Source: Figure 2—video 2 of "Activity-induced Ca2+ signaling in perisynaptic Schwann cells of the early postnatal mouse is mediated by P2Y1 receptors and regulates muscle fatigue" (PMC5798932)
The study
The authors image calcium in terminal/perisynaptic Schwann cells (TPSCs), the glia at the nerve-muscle synapse, in diaphragm muscle dissected from young mice, and ask what controls these signals and what they do for muscle function.

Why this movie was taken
It is part of the basic description of TPSC calcium in otherwise normal tissue, varying how long the phrenic nerve is stimulated. The diaphragm is from a postnatal day 7 Wnt1-GCaMP3 mouse, in which Schwann cells (TPSCs and myelinating Schwann cells) express the calcium sensor GCaMP3 (green, brighter when calcium rises). Six panels show 40 Hz stimulation lasting 0.1 s (top left), 1 s (top middle), 2 s (top right), 5 s (bottom left), 10 s (bottom middle) and 30 s (bottom right), with a rest between bouts. Label: 20X objective. The printed clock runs from 0.05 to 59.65, apparently in seconds. Stimulus onset is not stated; whether contraction was blocked with the myosin inhibitor BHC is not stated for this movie. No scale bar.

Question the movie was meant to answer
Does GCaMP3 fluorescence in TPSCs change with nerve stimulation of different durations, and if so where, when and for how long?

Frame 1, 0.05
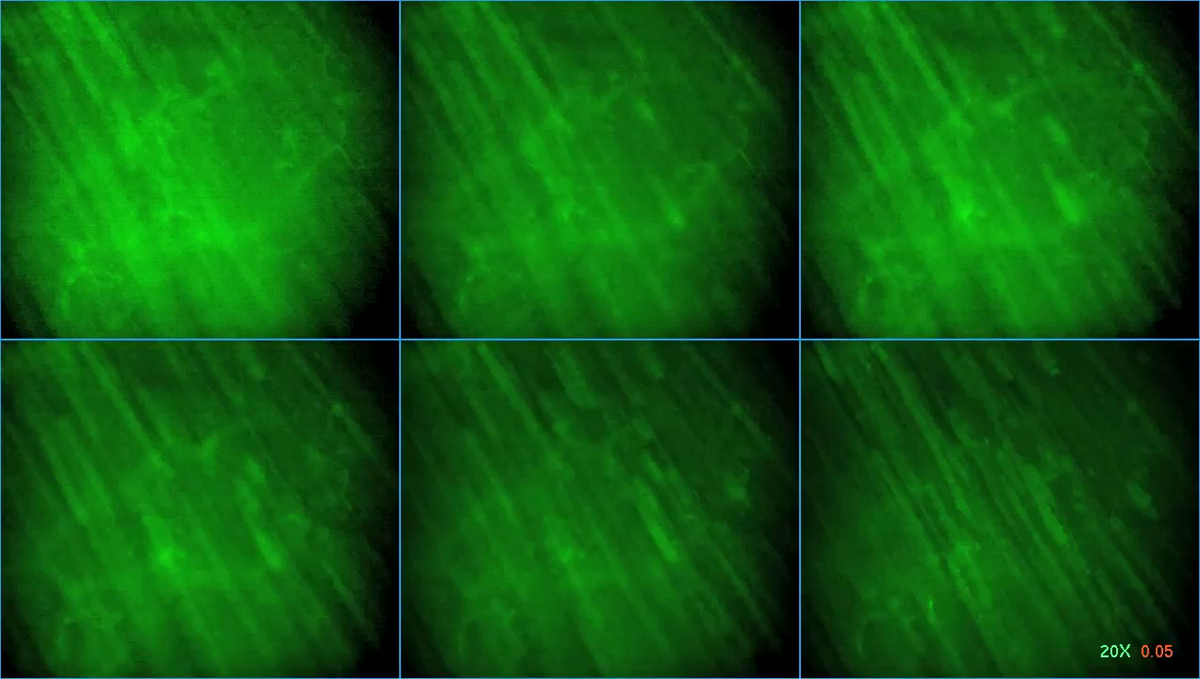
At rest, the synaptic glia of this P7 diaphragm appear to hold calcium low. Phrenic motor axons, wrapped by Schwann cells that will myelinate or are myelinating, branch onto muscle fibers, and each terminal is capped by a few TPSCs. When action potentials release acetylcholine with co-released ATP, TPSCs can sense these transmitters. In work at other neuromuscular junctions, muscarinic and purinergic G-protein-coupled receptors release calcium from internal stores through IP3. GCaMP3, driven by Wnt1-Cre in the neural crest lineage, reports that rise in the glia rather than in muscle or axon.

The experiment asks how much activity the glia need: 40 Hz trains deliver roughly 4 impulses in 0.1 s and 1,200 in 30 s, so the panels test whether the response has a threshold, tracks the train or fades during it.

At 0.05, no panel shows the cluster of compact, bright cells expected of active TPSCs across an endplate band. Parallel muscle fibers stand out only faintly, probably by autofluorescence and scattered light, with a few brighter patches and one small bright spot in the 30 s panel that could be a glial cell with spontaneous calcium or simply a fluorescent cell. Baseline brightness differs between panels, so each must be compared with itself.

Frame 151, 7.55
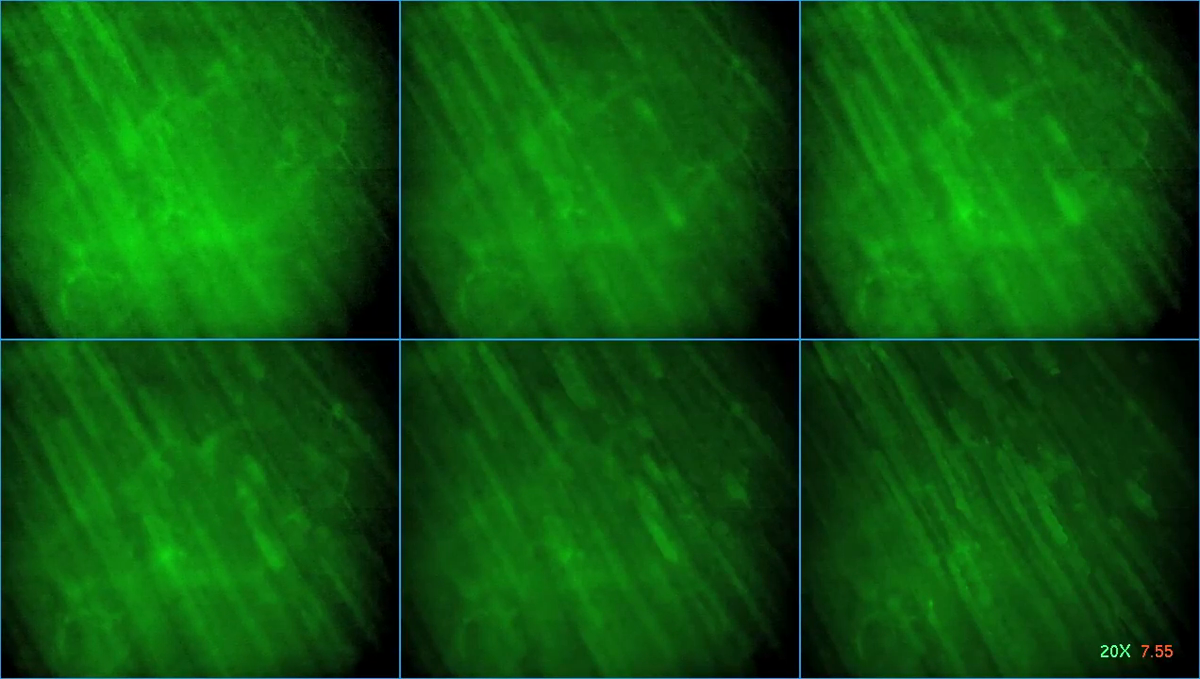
The synaptic glia stay quiet as a population in all six panels: no endplate band lights up and the muscle fibers hold their positions, so nothing suggests that the nerve has fired yet. The silence is shared by the 0.1 s and 30 s panels, so the simplest reading is that this is the pre-stimulus baseline. It cannot yet tell us about a threshold, and the stillness alone does not prove that stimulation is absent, because contraction may be blocked.

A few glia act on their own. In the 0.1 s panel a small branched patch raises GCaMP3 at about 3, peaks near 4 and is nearly back down by 7.5, and in the 5 s panel one spot begins to rise after about 6. With no neighbor joining, these look like spontaneous calcium rises in single Schwann cells or their processes, perhaps from store release or from transmitter that leaks out without nerve firing. Elsewhere pumps presumably keep cytosolic calcium low and stores loaded.

The small bright spot in the 30 s panel persists and dims only slightly, with no clear rise and fall, which favors steady fluorescence over a brief spontaneous transient.

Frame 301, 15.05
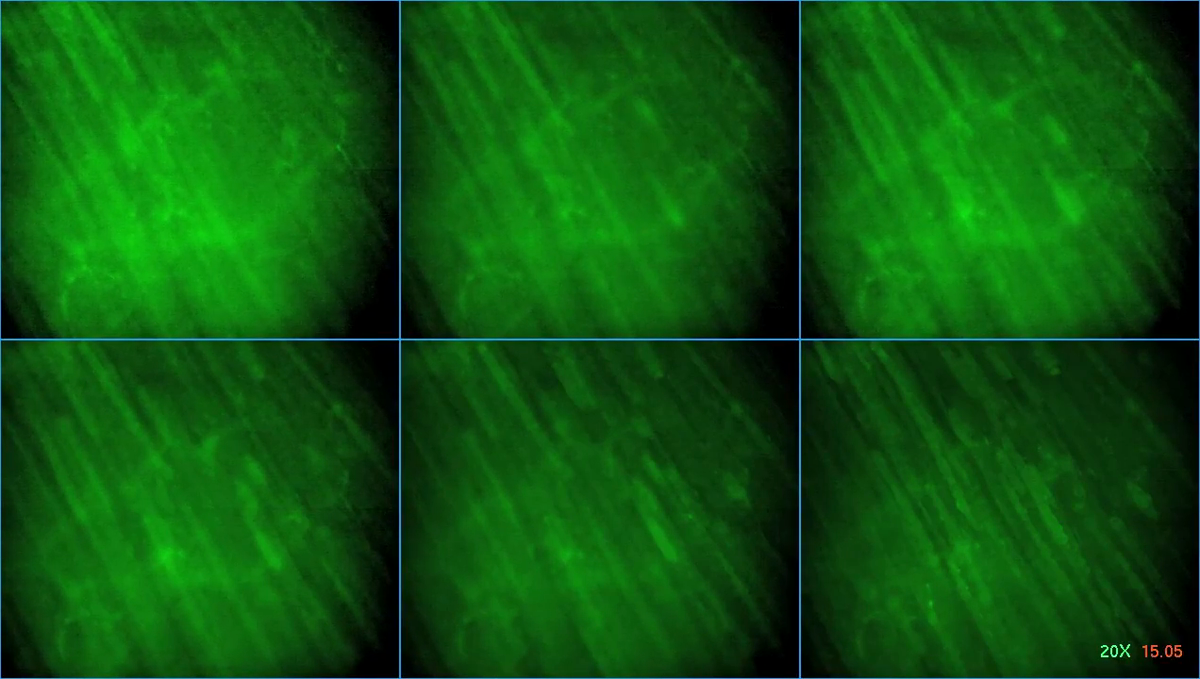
The TPSCs remain at rest as a population: across these 7.5 s no group of them raises GCaMP3 together in any panel, and the muscle fibers stay in place. In other neuromuscular preparations, glial responses to high-frequency trains typically begin within seconds. The absence of any shared response, now about 15 s long and including the 10 s and 30 s panels, therefore makes it more likely that stimulation has not begun than that the glia are slow to respond.

Single cells are less quiet. The spot that began rising in the 5 s panel peaks near 8.8 and fades by about 13. One spot in the 10 s panel rises near 11 and another in the 30 s panel from about 12. In the 0.1 s panel a point on a thin curved process brightens from about 12 and a second one nearby from about 14. Each stays local and lasts several seconds, so these are probably spontaneous calcium rises in individual Schwann cells or processes, unrelated to nerve firing. They show that cells can raise calcium alone without recruiting neighbors.

In the 30 s panel, the bright spot has become fainter and more broken up, so my leaning toward steady fluorescence was too firm; weak spontaneous calcium activity or a small focus change both remain possible.

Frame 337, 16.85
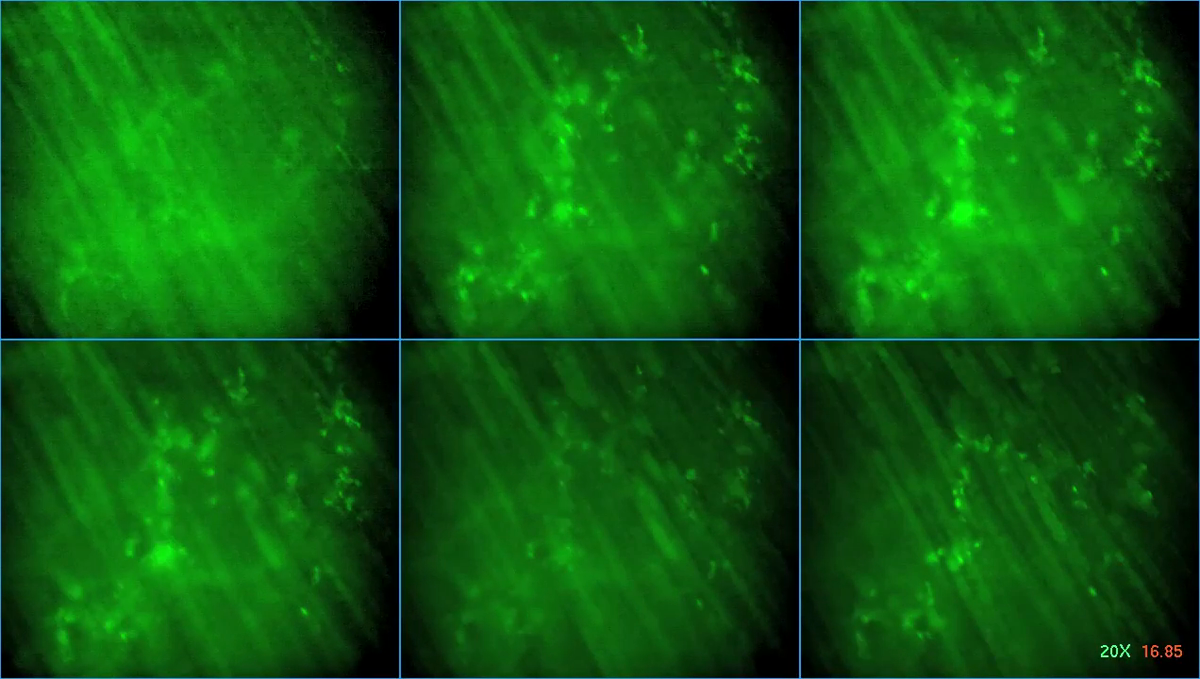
The phrenic nerve has begun firing and the TPSCs switch on after it. At about 15.4 to 15.6 the muscle fibers make a small step and lose a little sharpness in every panel except 0.1 s, where they only flick for about 0.1 to 0.2 s, so a weak contraction marks stimulus onset. It is largely suppressed, probably by a contraction blocker. In the 1 s panel the fibers begin to settle back near 16.6, as its train should end.

GCaMP3 rises about 0.7 s after the step in the 1, 2, 5 and 30 s panels, in compact clusters along a winding endplate band and in groups to one side, while the fibers between them stay dim, as expected if transmitter acts locally at each synapse. The side group leads, near 16.15 to 16.25, and much of the band follows within about 0.3 s. The 10 s panel starts about 1 s after its step and is still weak. A delay of this length fits a receptor and second-messenger route to store release better than direct calcium entry, but the movie does not identify the pathway.

The near-matching layout indicates the same cells answering successive bouts. The 0.1 s train lifts only faint points in the side group and one cluster at an end of the band, so a few impulses engage glia weakly, while 1 s already recruits many cells. Two of the 0.1 s points were brightening before the flick; they lie in the side group, so they are probably TPSCs with spontaneous calcium.

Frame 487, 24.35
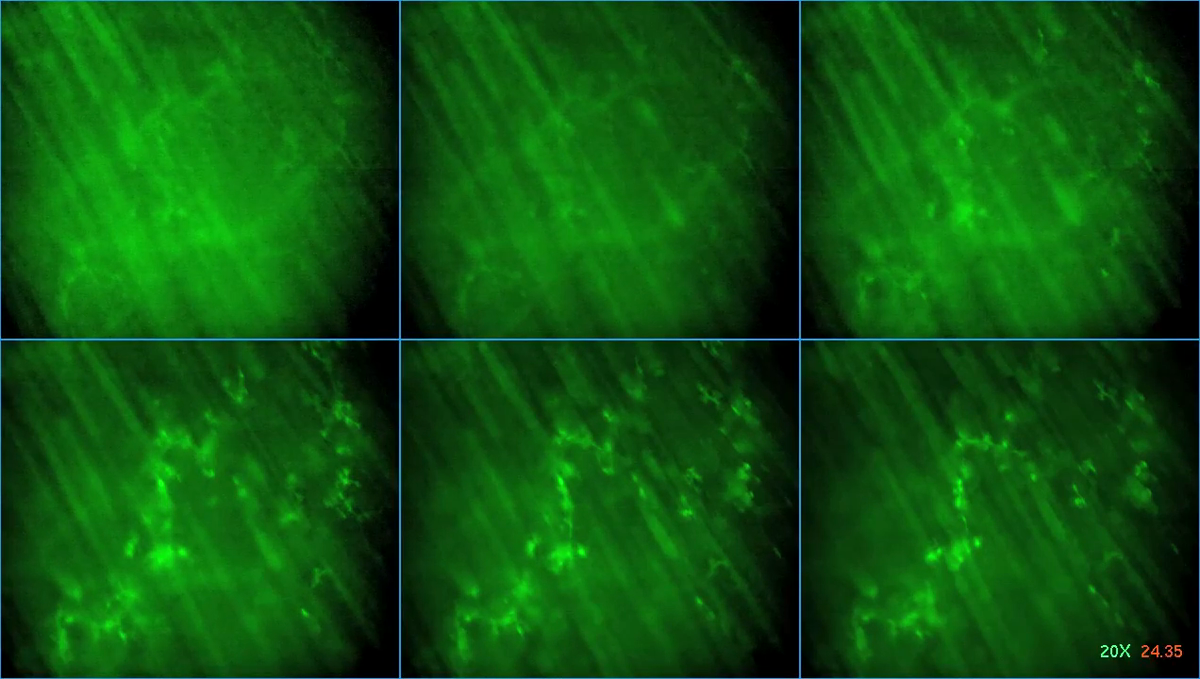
The TPSCs now separate by train length: their calcium stays up while transmitter presumably keeps arriving, then falls over seconds. The fibers relax by a small step near 17.6 in the 2 s panel and near 20.65 in the 5 s panel, which times the ends of those trains. In the 1 s panel, GCaMP3 peaks near 17.6, about 1 s after its train, is halved by 21 and has largely faded by 23. With 2 s, the same cells become brighter, peak around 18 to 19 and are mostly dim now, with a residue along the endplate band. With 5 s, they peak near 21.5 and have lost about a quarter of their signal. All three responses outlast their trains. GCaMP3 itself usually dims within about a second, so the tail probably reflects slow calcium clearance or lingering receptor signaling.

The 10 s cells have climbed to a strong response, so their lag was delay rather than failed recruitment. The 30 s cells peak near 20 to 22 and are still close to that level, though a few side cells are already sagging. In the 0.1 s panel, the faint points peak near 17.2 at roughly a sixth of the 1 s response and subside by about 21, with most of the band never joining in, which supports a need for more than a few impulses for a full response.

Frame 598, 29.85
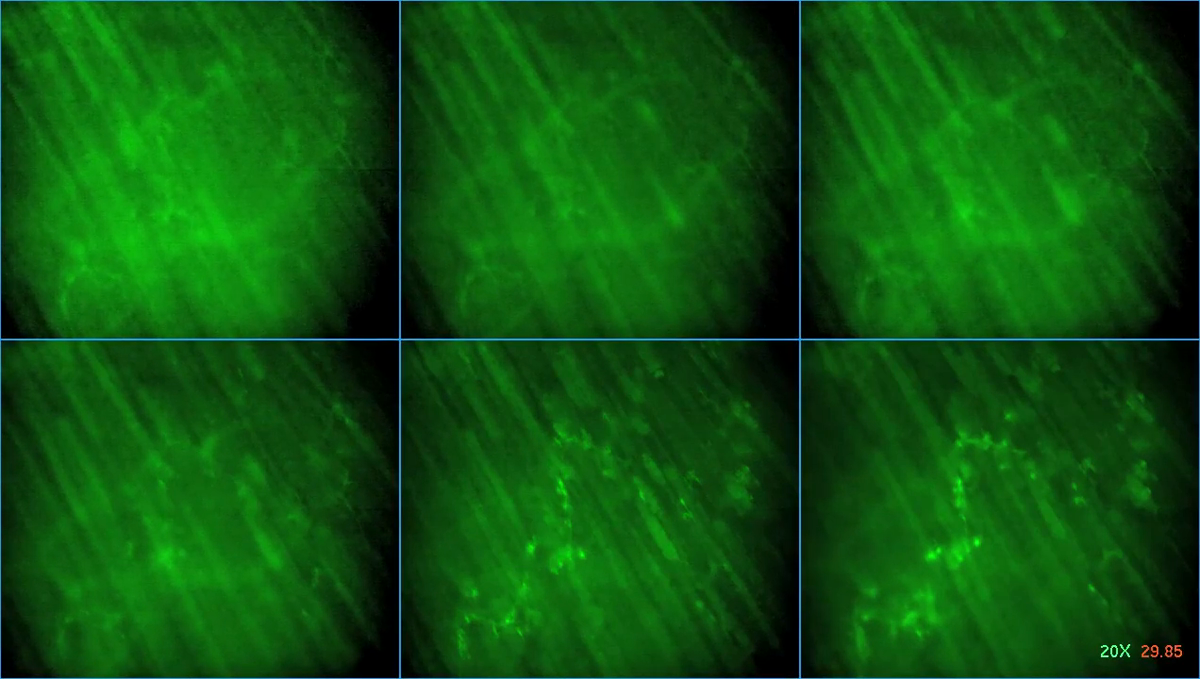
The TPSCs in the 5 s panel are now clearing their calcium. GCaMP3 falls steepest between about 24.5 and 27.5, 4 to 7 s after the train, leaving a weak residue in the densest cluster of the endplate band, while the last glow in the 2 s panel has also gone. Counted from the fiber relaxation that ends each train, the 1, 2 and 5 s responses need about 7, 8 and 9 s to lose nine tenths of their signal. Recovery therefore lengthens only a little with train length, as expected if pumps remove calcium and refill stores once transmitter release stops.

In the 10 s panel, the fibers relax near 26 and the TPSCs then dim to about half their peak, further in the side groups than in the band. The 30 s cells remain active but are no longer flat: with the train still running they have slipped to roughly three quarters of their peak, and the inner side cells much further. Less transmitter per impulse, receptor desensitization, store depletion, bleaching or slow focus drift could each contribute.

The 1 s cells stay quiet. In the 0.1 s panel one side-group spot rises from about 25, peaks near 28 and then falls, alone and without stimulation, so it is probably another spontaneous rise.

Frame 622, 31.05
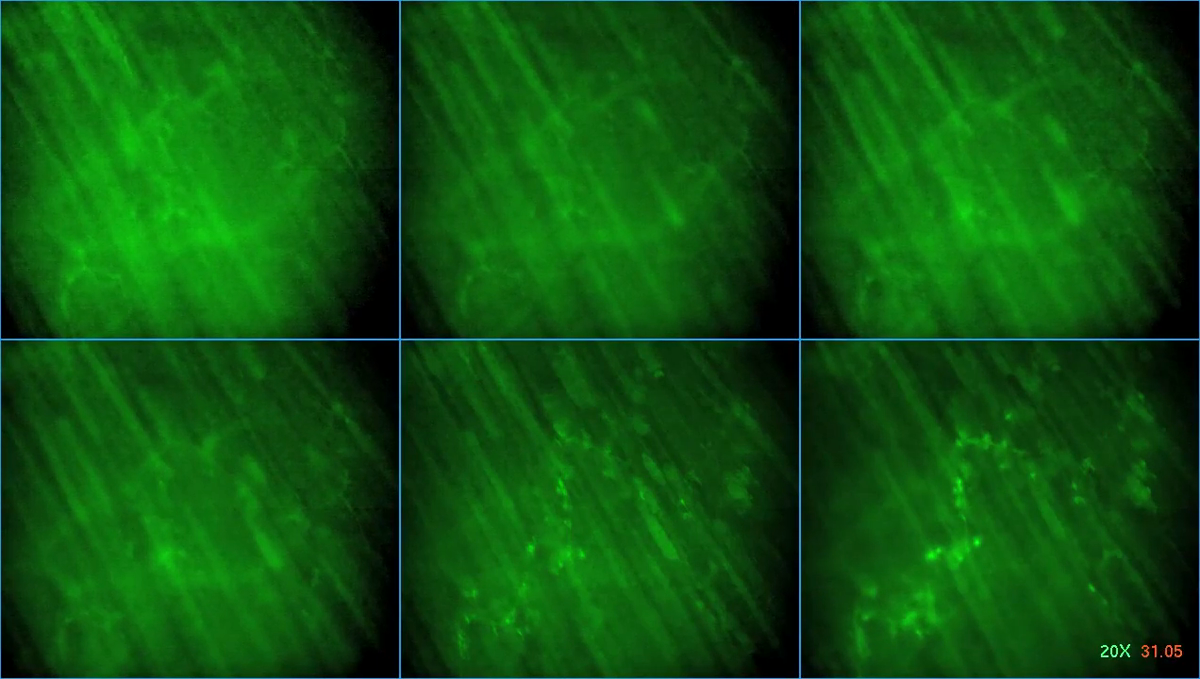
The TPSCs in the 10 s panel keep clearing calcium, and their decline is gradual and shared along the endplate band: nearly every point of GCaMP3 signal weakens over this 1.2 s, from about half to a third of its peak, yet most cells are still above the surrounding tissue. The spots fade in place, with no wave passing from cell to cell, which suggests each glial cell is restoring its own calcium after its synapse falls quiet. These cells are about 5 s past their train, a stage at which the 5 s cells were also partway through their fall.

In the 30 s panel, the same cells stay active, with a slow loss of about 8% over this interval. The side group fades faster than the band, so the cells are not losing drive, or focus, equally. The loss is far slower than the post-train fall beside it, as expected if transmitter release continues but the response to it is weakening.

The last 5 s residue also fades, so it was mostly calcium still returning to rest. The three shorter-train panels otherwise stay at rest.

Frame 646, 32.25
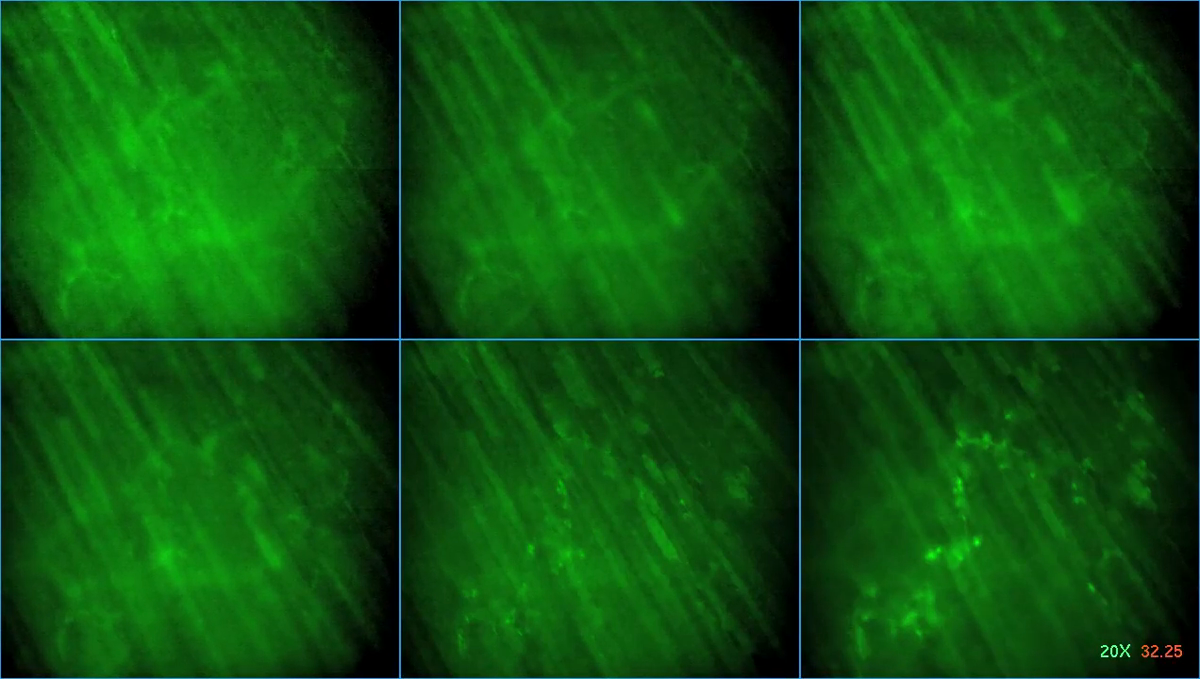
The TPSCs in the 10 s panel are nearing the end of their calcium recovery. Over this 1.2 s, GCaMP3 drops further along the whole endplate band and in the side groups to about a fifth of its peak, and many cells are now small, weak points. The fall is smooth and the cells do not flicker back on, as expected if pumps are steadily outpacing any remaining store release. The elongated patches beside the side group barely dim, so they are probably muscle fiber background rather than slow glia.

In the 30 s panel the same cells lose only about 5% of their signal, nearly 17 s into the train. A sag this slow suggests that calcium supply still almost matches removal while the nerve keeps firing, although the movie cannot separate refilled stores from calcium entry, and bleaching may add to the loss.

The 1, 2 and 5 s panels stay at rest. In the 0.1 s panel a small patch lying along a muscle fiber, away from the endplate band, brightens from about 31. It did not answer the nerve, so it may be a non-synaptic cell that carries the sensor and has a spontaneous calcium rise.

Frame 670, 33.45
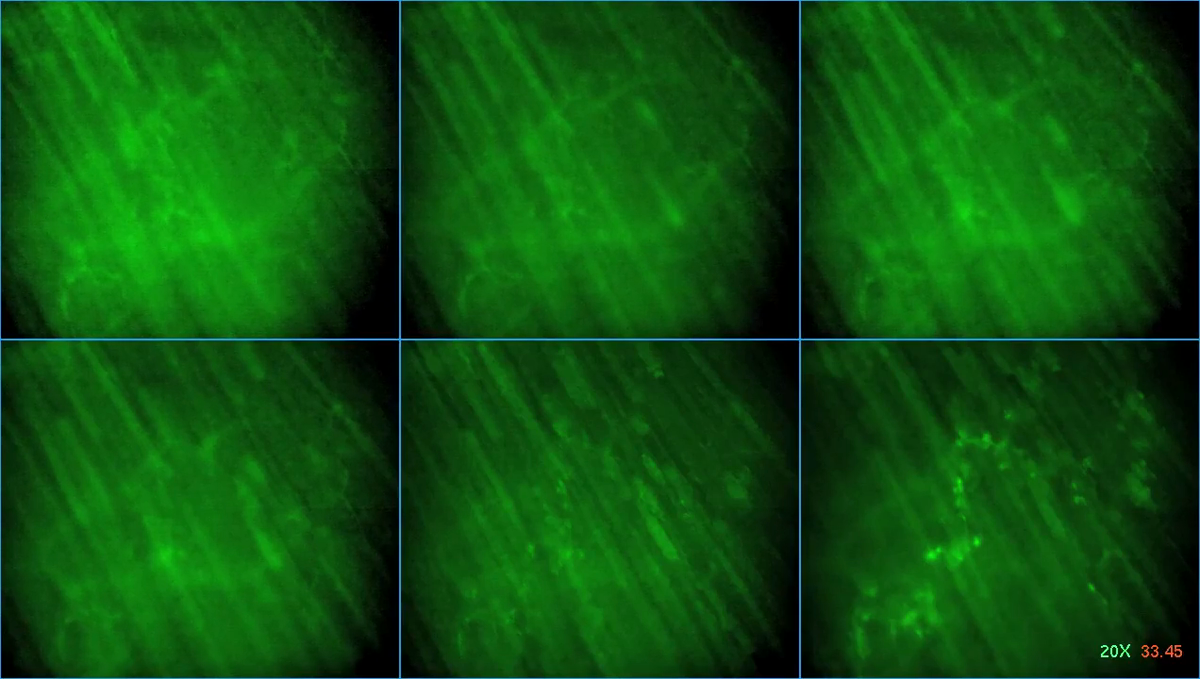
The TPSCs in the 10 s panel are in the slow tail of their recovery: GCaMP3 falls only a little more along the endplate band over this 1.2 s, to about a tenth of its peak, leaving small points barely above the surrounding fibers. The slowing is what pumps would produce as calcium nears its resting level. These cells are about 7.5 s past their train, close to the recovery time of the shorter responses, so a tenfold longer train than 1 s has not obviously prolonged clearance.

In the 30 s panel the TPSCs keep sagging slowly, to a little under two thirds of their peak, with the band cells brightest throughout and no visible cycling on and off. That suggests sustained calcium that is slowly declining rather than repeated spikes, at least over this interval, and fits continuing but weakening drive. Differences in brightness between these cells could reflect calcium, sensor amount or focal depth. The 1, 2 and 5 s panels show no new recruitment; the patch along a fiber in the 0.1 s panel passes its peak and stays raised.

